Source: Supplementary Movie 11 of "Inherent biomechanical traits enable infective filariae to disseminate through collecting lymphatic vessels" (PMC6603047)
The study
The authors image infective third-stage (L3) larvae of the rodent filarial nematode Litomosoides sigmodontis to find out what guides their migration from the skin through host tissues.

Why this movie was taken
Fluid flow is hard to control in anaesthetised mice, so larvae were filmed in vitro in a transparent PDMS microfluidic maze of hexagonally arranged 50 × 50 µm channels filled with culture medium. Larvae were pipetted into a round Central Station and left to spread for 10 min. The text cites this movie for the applied-flow condition (15 nL/s pumped in at the northeast corner; the methods put the outlet at the southwest, but the figure legend says southeast). A separate movie shows the no-flow condition. Single greyscale panel, no marker described. Recordings lasted 30 min; the printed clock runs from 6:32 to 7:01 (5/16/2011). Scale bar 500 µm. Unsure: which flow run this is, and whether the frame's top is north.

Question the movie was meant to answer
How do the larvae move through the channels, and does their direction of travel bear any relation to the applied current?

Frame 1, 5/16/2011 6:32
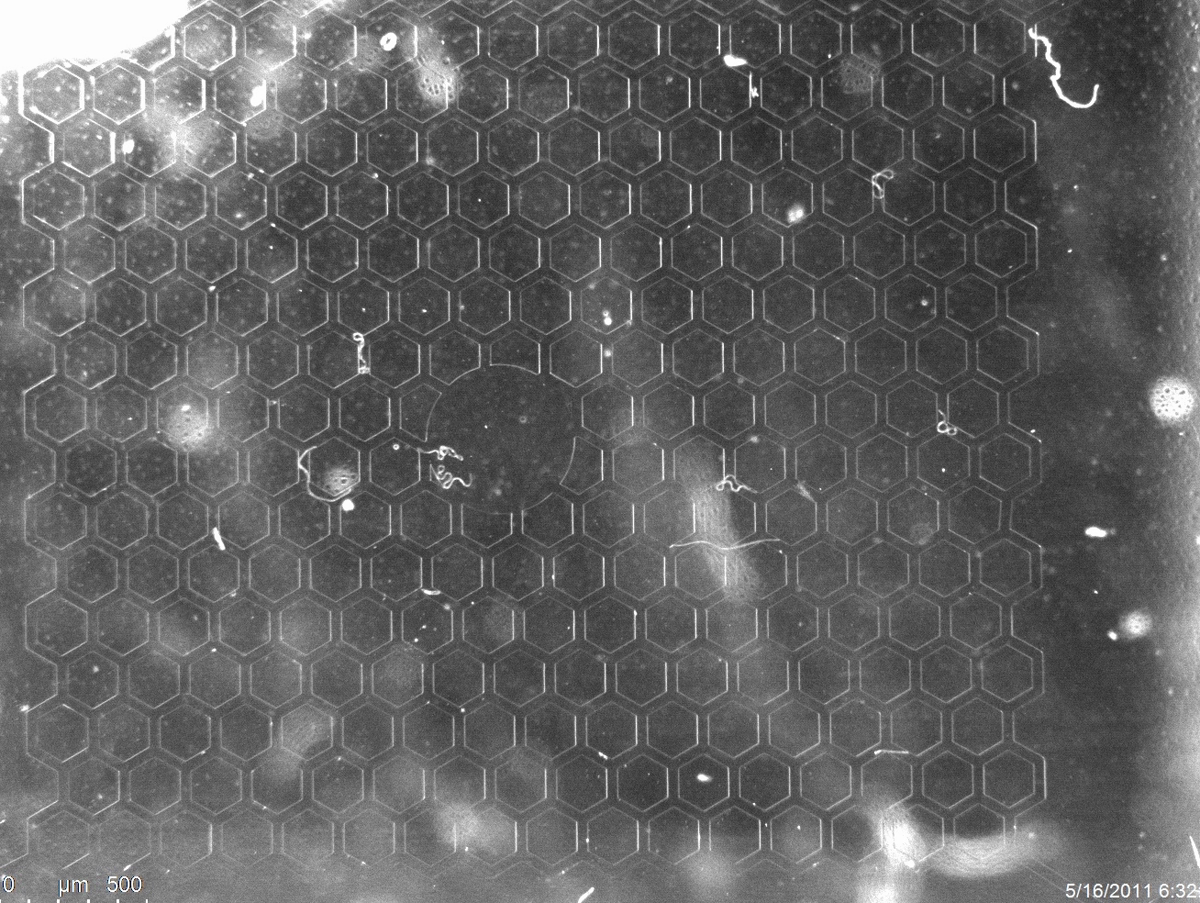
The infective larvae are muscular, cuticle-bound worms that must travel actively through their host. In natural infections, mites deliver them into rodent skin, and they reach the pleural cavity after a lymphatic phase [PMC5438187]. Nematodes have only longitudinal body-wall muscle; alternating dorsal and ventral contraction against a pressurised body cavity bends the worm, and pushing those bends against a surface drives it along. Anterior amphids and touch-sensitive neurons could supply chemical and mechanical cues. In this maze, 50 µm channels supply walls to push on and a choice at every junction, so the test is whether larvae orient to a current, ignore it or are simply carried.

After their settling period, the larvae have already dispersed. Two remain tightly folded at the western edge of Central Station, while another just beyond it bends around a hexagonal post. Others occupy channels on both sides, making eight in all. A bright worm-shaped object outside the maze's upper right corner may be debris. Postures range from compact coils to one nearly extended larva, about 0.5 mm long, following a zigzag of channels, so the animals probably differ in activity or bending phase. A single frame shows neither heading nor flow, so this spread is only the starting point and not evidence of a directional response.

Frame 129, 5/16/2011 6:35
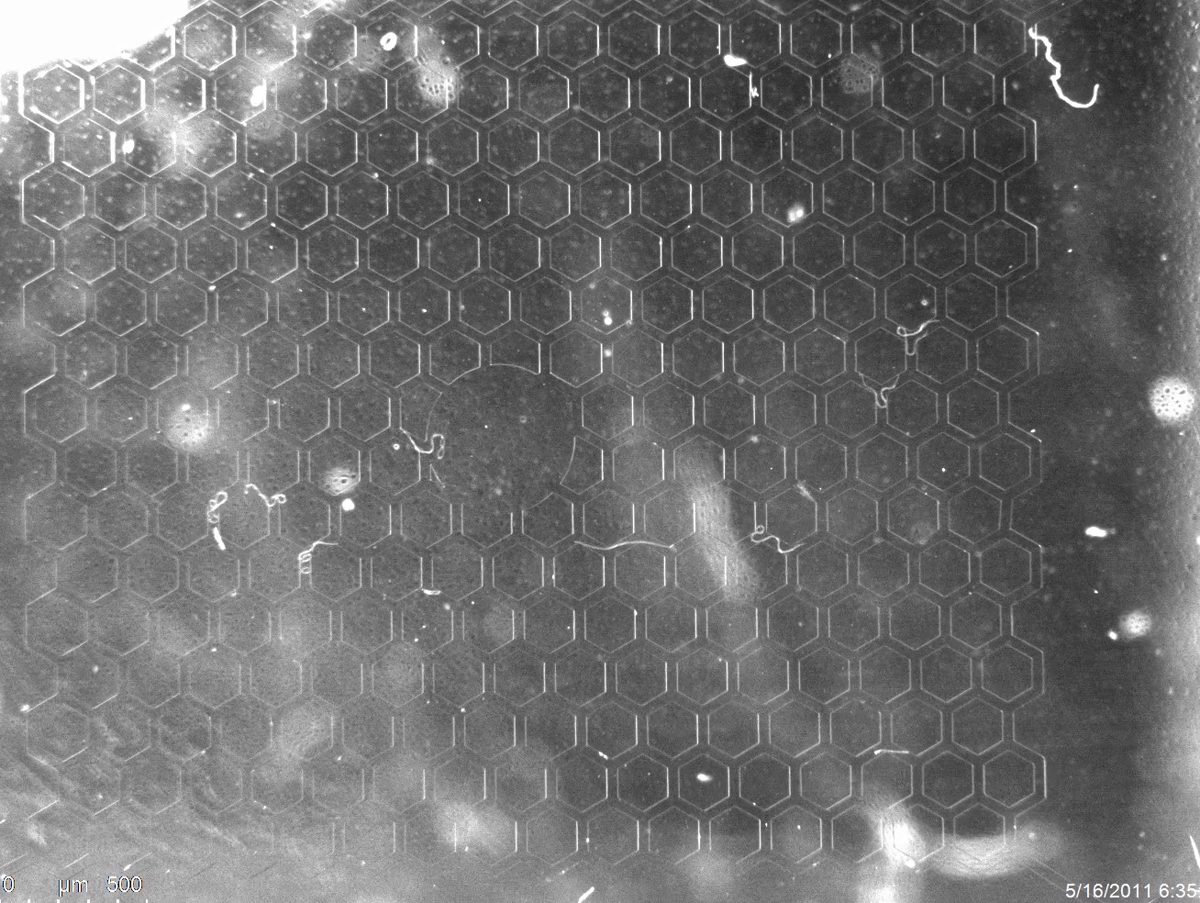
The larvae are travelling by repeated folding and extension, braced against the channel walls. In about two minutes most inside the maze move at least about a post's width, alternating compact coils with stretched shapes. The two larvae at Central Station's edge leave into the western channels. With the post-hugging larva they form a loose group to the station's lower left, though two briefly overlap and one doubles back. The larva north-west of the station heads toward its edge. On the right, one larva descends several rows, while its neighbour climbs, turns left and drops back.

Such reversals suggest self-propelled search with choices at junctions, rather than bodies simply being carried. The nearly straight larva is the exception: it slides leftward with little bending, pausing for about half a minute and then speeding up, so drift with sticking and shallow crawling both remain possible. Net moves lean downward and several leftward, but with the flow axis uncertain I can't call this upstream or downstream.

The bright worm-shaped object outside the maze never changes shape, so it is probably a fibre or an inactive worm.

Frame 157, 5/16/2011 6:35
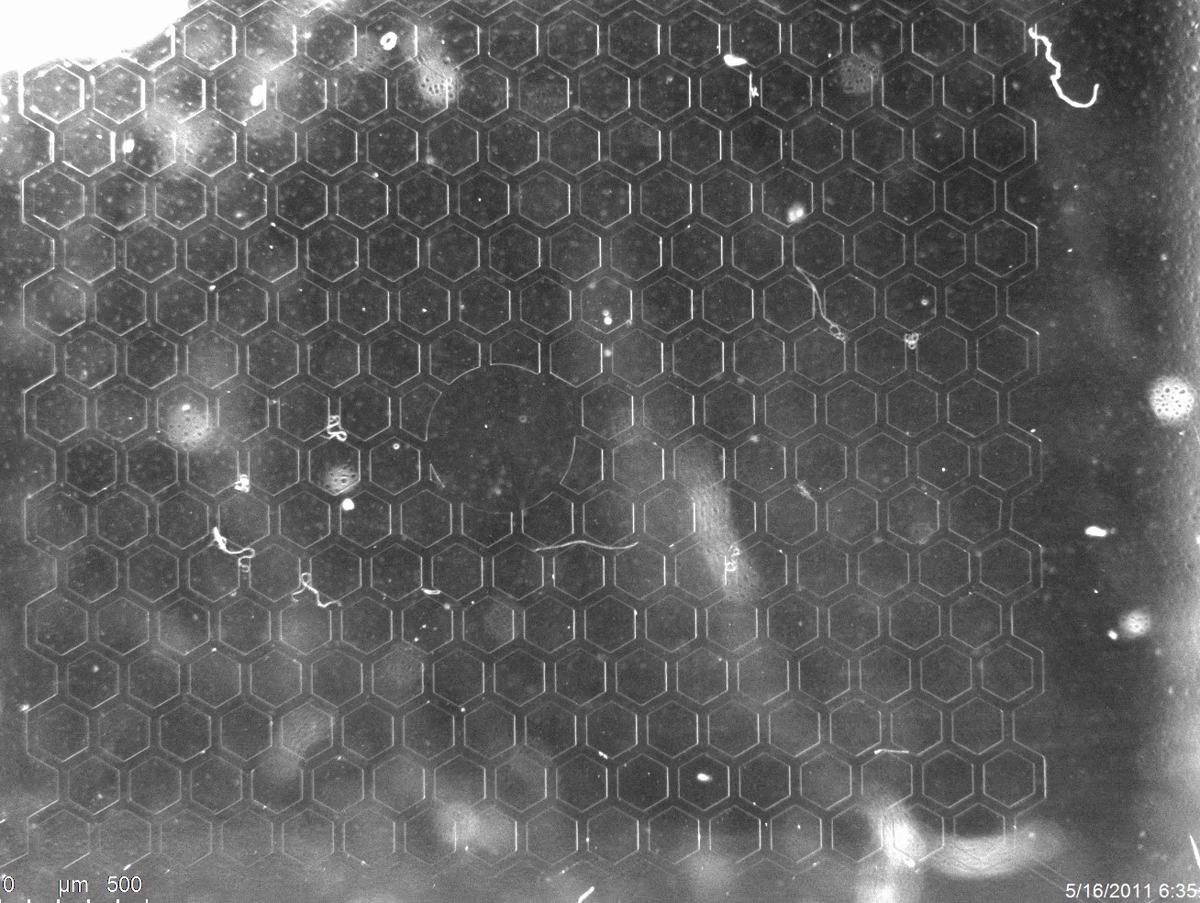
The larvae keep exploring by fold-and-extend crawling, and even within one clock minute several travel about a post's width or more. The larva that had reached Central Station's edge retreats west, stretching and recoiling as it goes. The two upper-right larvae meet and overlap, then part: one climbs up and left and straightens along its channel while the other stays coiled nearby. The encounter gives no sign of lasting attraction.

In the lower-left group, one larva slips past a stationary bright rod, probably debris, and bends around a post toward the right; another edges downward, and the third recoils almost in place.

The nearly straight larva slides farther left while barely changing shape, so drift and shallow crawling still can't be separated. The larva to its right also moves left and down, folding as it goes. About half the animals shift left, but the climb and rightward move weaken the downward lean noted earlier. Passive transport alone would not readily produce such divergent paths.

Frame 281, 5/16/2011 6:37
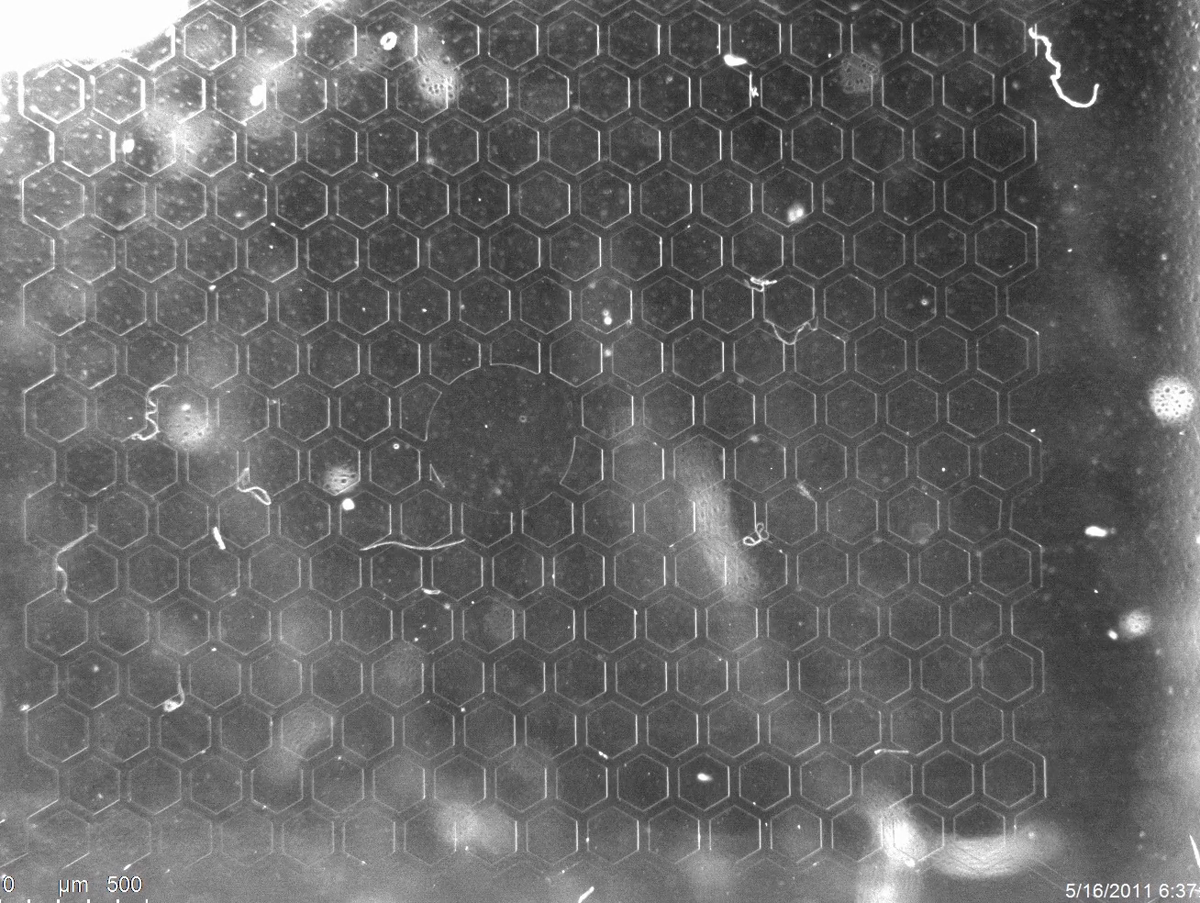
The larvae still crawl by coiling and stretching, but their net travel now leans strongly leftward. In about two minutes, the three western larvae converge at the stationary rod, overlap, then disperse: one ends farther west, one works upward past the bubble, and one stays just above the rod. Their overlap hides who went where, though the trio as a whole shifts left. The lower larva descends, then turns left. Both upper-right larvae also shift left, one after climbing, recoiling and doubling back. The larva right of the pale streak is the exception: it wanders down and up but ends almost where it began.

The nearly straight larva travels nearly three post-widths left, but pauses midway and then speeds up. Constant drift explains that poorly; shallow crawling, or intermittent sticking in the current, is more plausible.

A shared heading superimposed on individual search fits a directional bias, but the uncertain flow axis prevents me from calling it upstream or downstream.

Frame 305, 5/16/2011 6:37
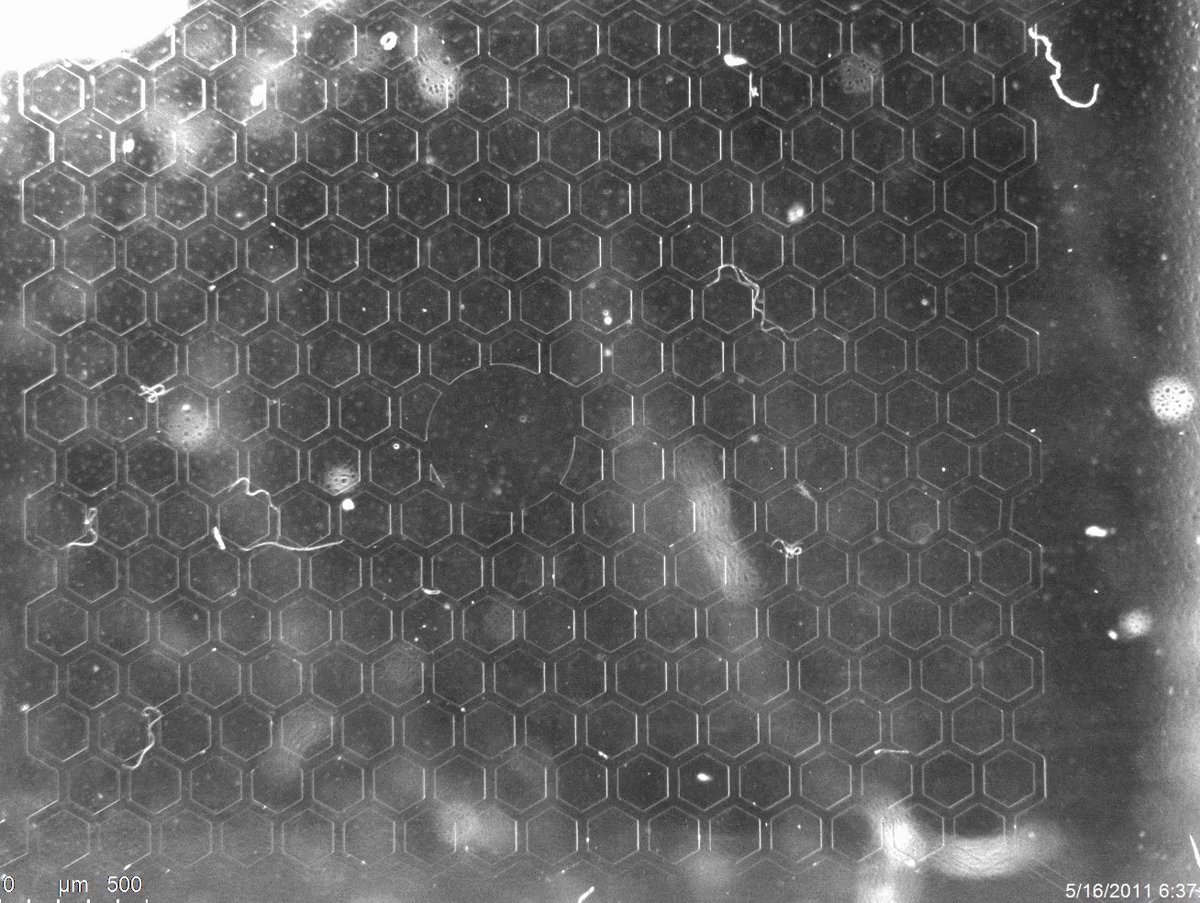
The larvae are searching back and forth more than advancing, so the shared leftward heading weakens. The larva beside the central bubble stretches toward it, coils, then extends back around almost its original post. The far-west larva folds repeatedly and ends slightly up and right of where it began, the larva by the western bubble coils a little higher, and the one right of the pale streak shifts right early, then stays balled up. Only the lowest larva clearly continues down and left. Such reversals are expected of muscle-driven bending against walls and don't fit simple carriage by the current.

The upper-right pair meet again and stretch up and left along one channel, their bodies overlapping. Mutual attraction is possible, but shared route choice could produce the same result.

The nearly straight larva covers about two post-widths leftward, in jumps separated by pauses, with little bending. Large folds drive the others, so I now favour drift with intermittent sticking, though shallow crawling isn't excluded.

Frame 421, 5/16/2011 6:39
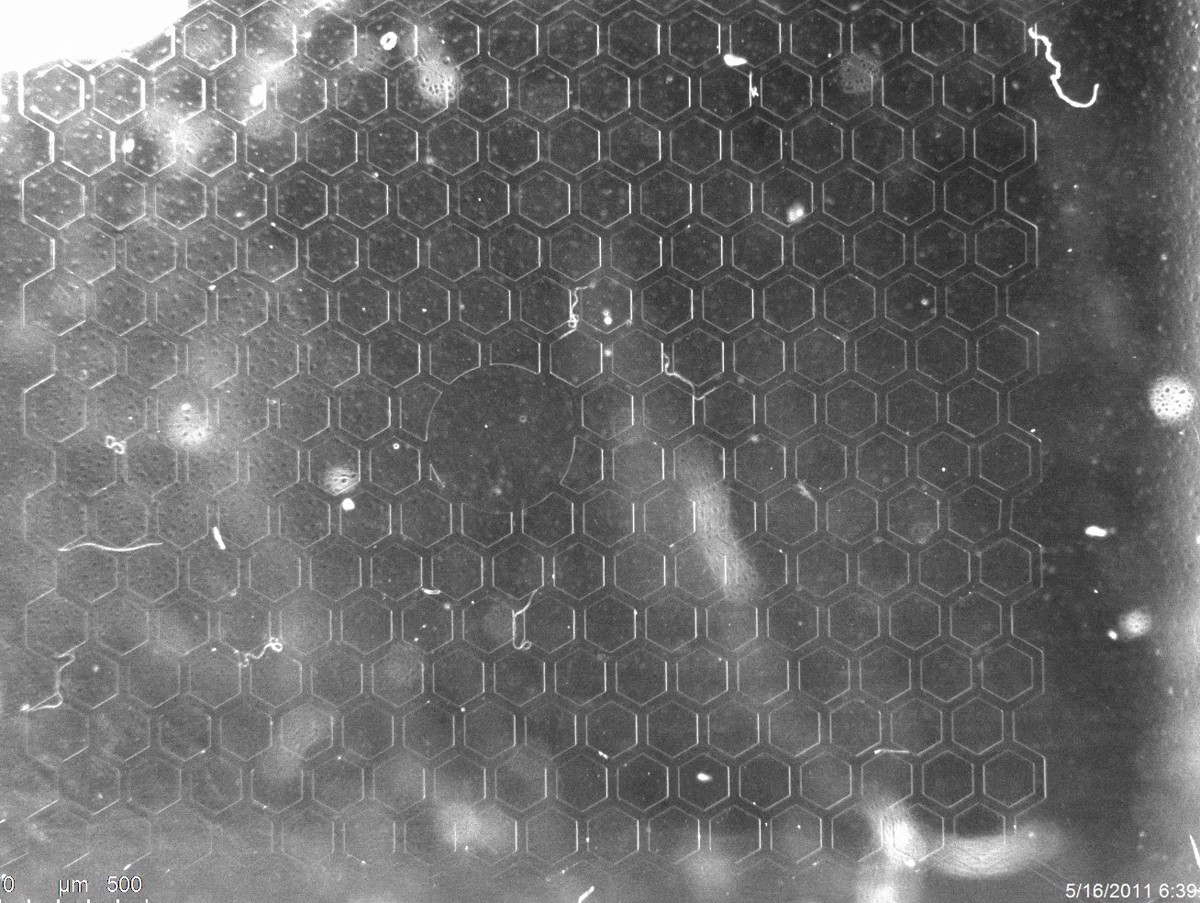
The larvae's individual searches again carry a common heading, so the leftward bias I thought was weakening returns, now with a downward component. The larva right of the pale streak leaves its ball and covers about four post-widths left and downward, mostly in one burst, before stretching back upward. The larva by the rod passes the nearly straight one and descends about three rows, and the far-west larva works down to the maze's edge. The upper-right pair separates, weakening the case for attraction: one reaches Central Station's upper rim and retreats, while the other descends.

The lowest larva balls up, then shifts about 0.4 mm down and slightly left within 3 s, moves on along the maze's lower-left edge and is gone within seconds. That is far faster than the larvae's usual progress, so current probably swept it out at that corner.

The nearly straight larva slides nearly three more post-widths left along one row, again pausing, so drift with sticking still fits.

Large folds and retreats show that the others propel themselves, but current could still bias their net progress. If the top is north and the outlet southwest, this heading is downstream; that orientation remains unconfirmed.

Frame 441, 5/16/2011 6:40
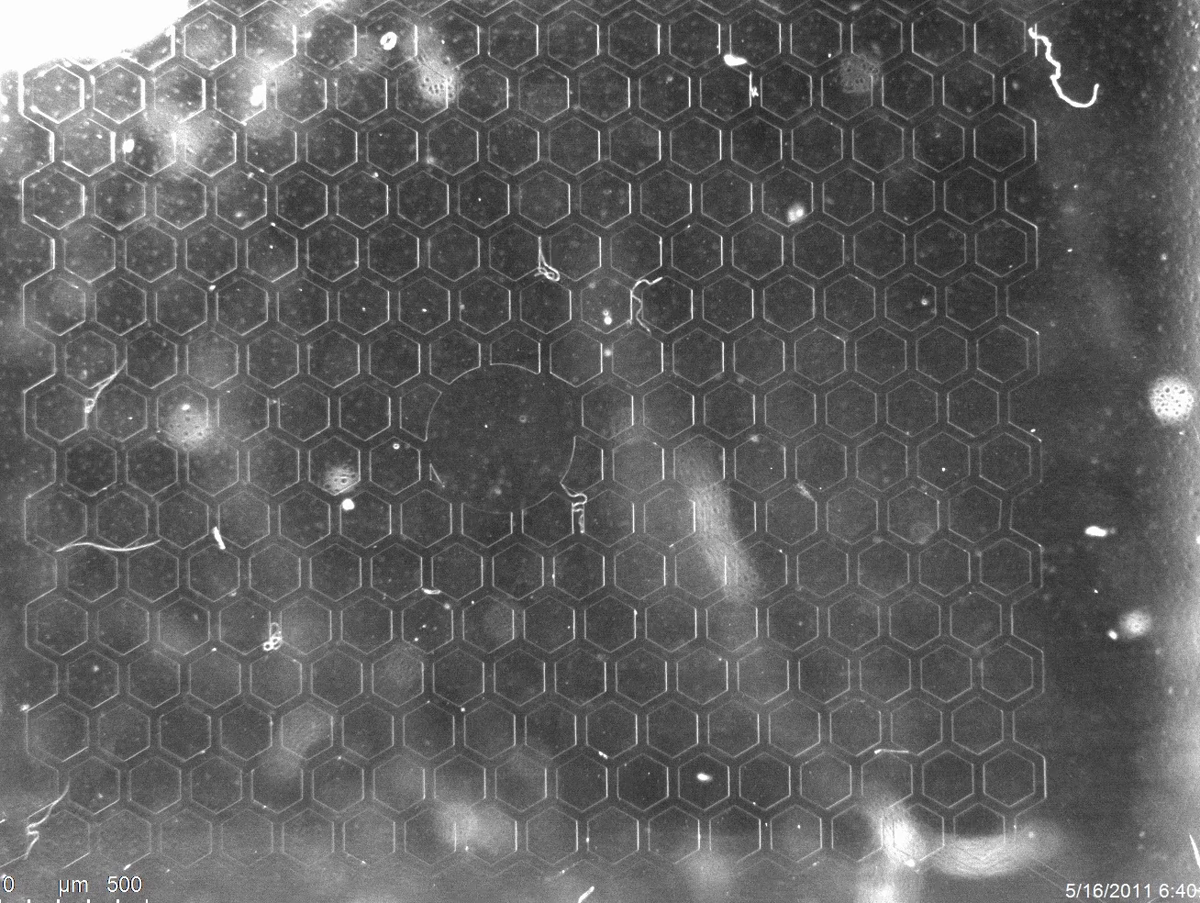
The larvae's individual search now outweighs any common heading: the left-and-down bias of the last interval has largely reversed. Four larvae gain roughly one to two rows upward. One climbs from below Central Station back to its lower-right edge, undoing part of its earlier descent. The two near the upper rim also drift somewhat left as they climb, one making a late, quick move, and the western larva uncoils and stretches up past the large bubble. The far-west larva does the opposite, descending over two rows along the maze's edge, while the larva below the rod extends, recoils and ends nearly in place.

The nearly straight larva has stopped, its position and shape almost unchanged. It may be wedged or inactive, or the local current may have weakened; its halt alone can't tell us which.

If the current is steady, these climbs mean that larvae can move against whatever bias it imposes. A change in flow is possible too, so the downstream reading is weaker.

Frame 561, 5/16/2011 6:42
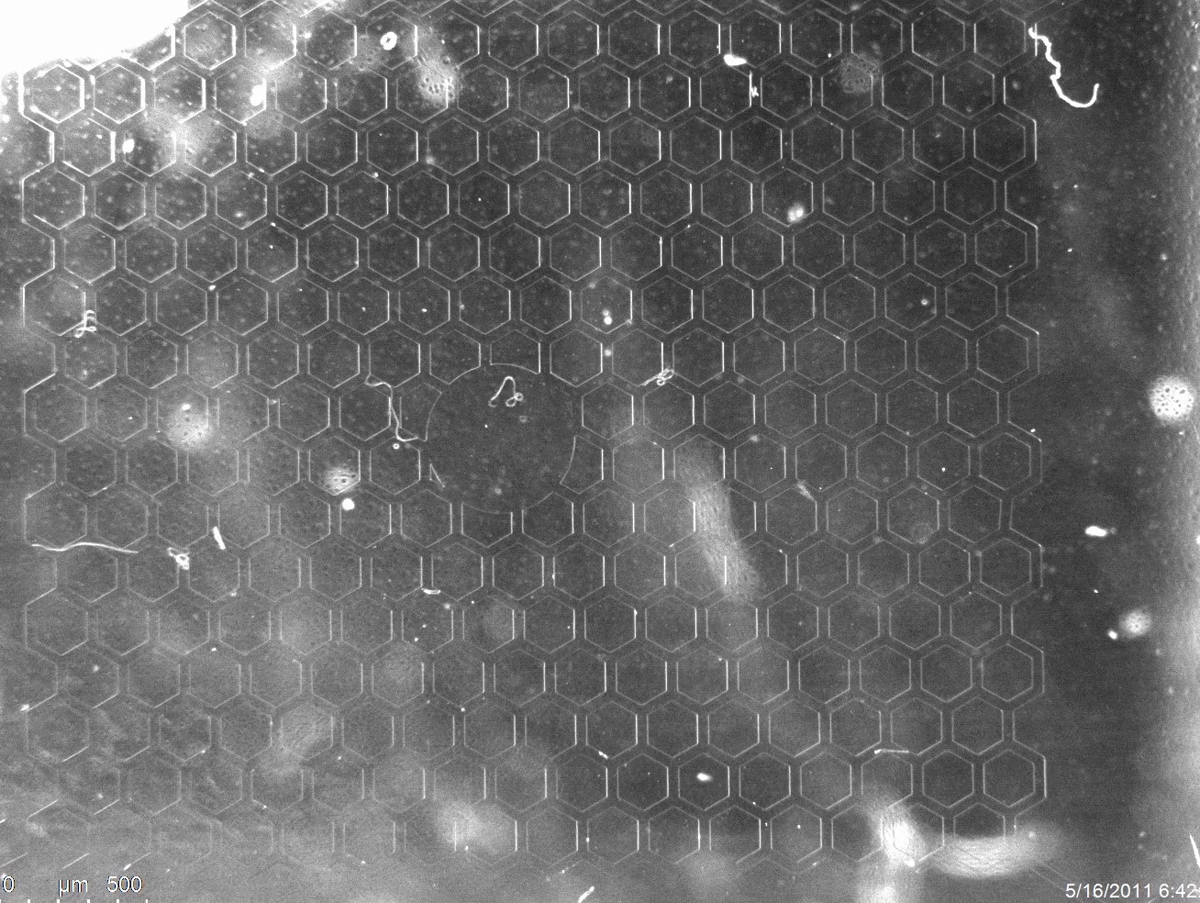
The larvae are still searching by folding and extending, but a leftward lean returns without the downward one. The larva at Central Station's lower-right edge crosses beside the lower rim in a quick burst, about 0.45 mm in 6 s. That is several times the usual pace in the channels, and in the open chamber it has few walls to push on, so current probably helped. It then slows, loops and stretches out among the western posts, about three post-widths left and above its start. The larva below the rod first folds almost in place, then unfolds and climbs left to the rod's row. The western larva pushes left, reverses and works upward. Of the pair above the station, one wanders left, turns down and enters it, while the other zigzags and descends. The larva at the bottom-left edge disappears early, probably leaving the view.

The nearly straight larva stays put for most of the interval, then slips left by under half a post-width, hardly bending, until its leading end reaches the maze's left margin. That restart makes temporary sticking in a current more plausible than permanent wedging, though weak crawling remains possible.

Mixed climbs and descents among the active larvae argue against simple transport in the channels, but the crossing suggests a leftward flow can move a larva that loses its wall contact.

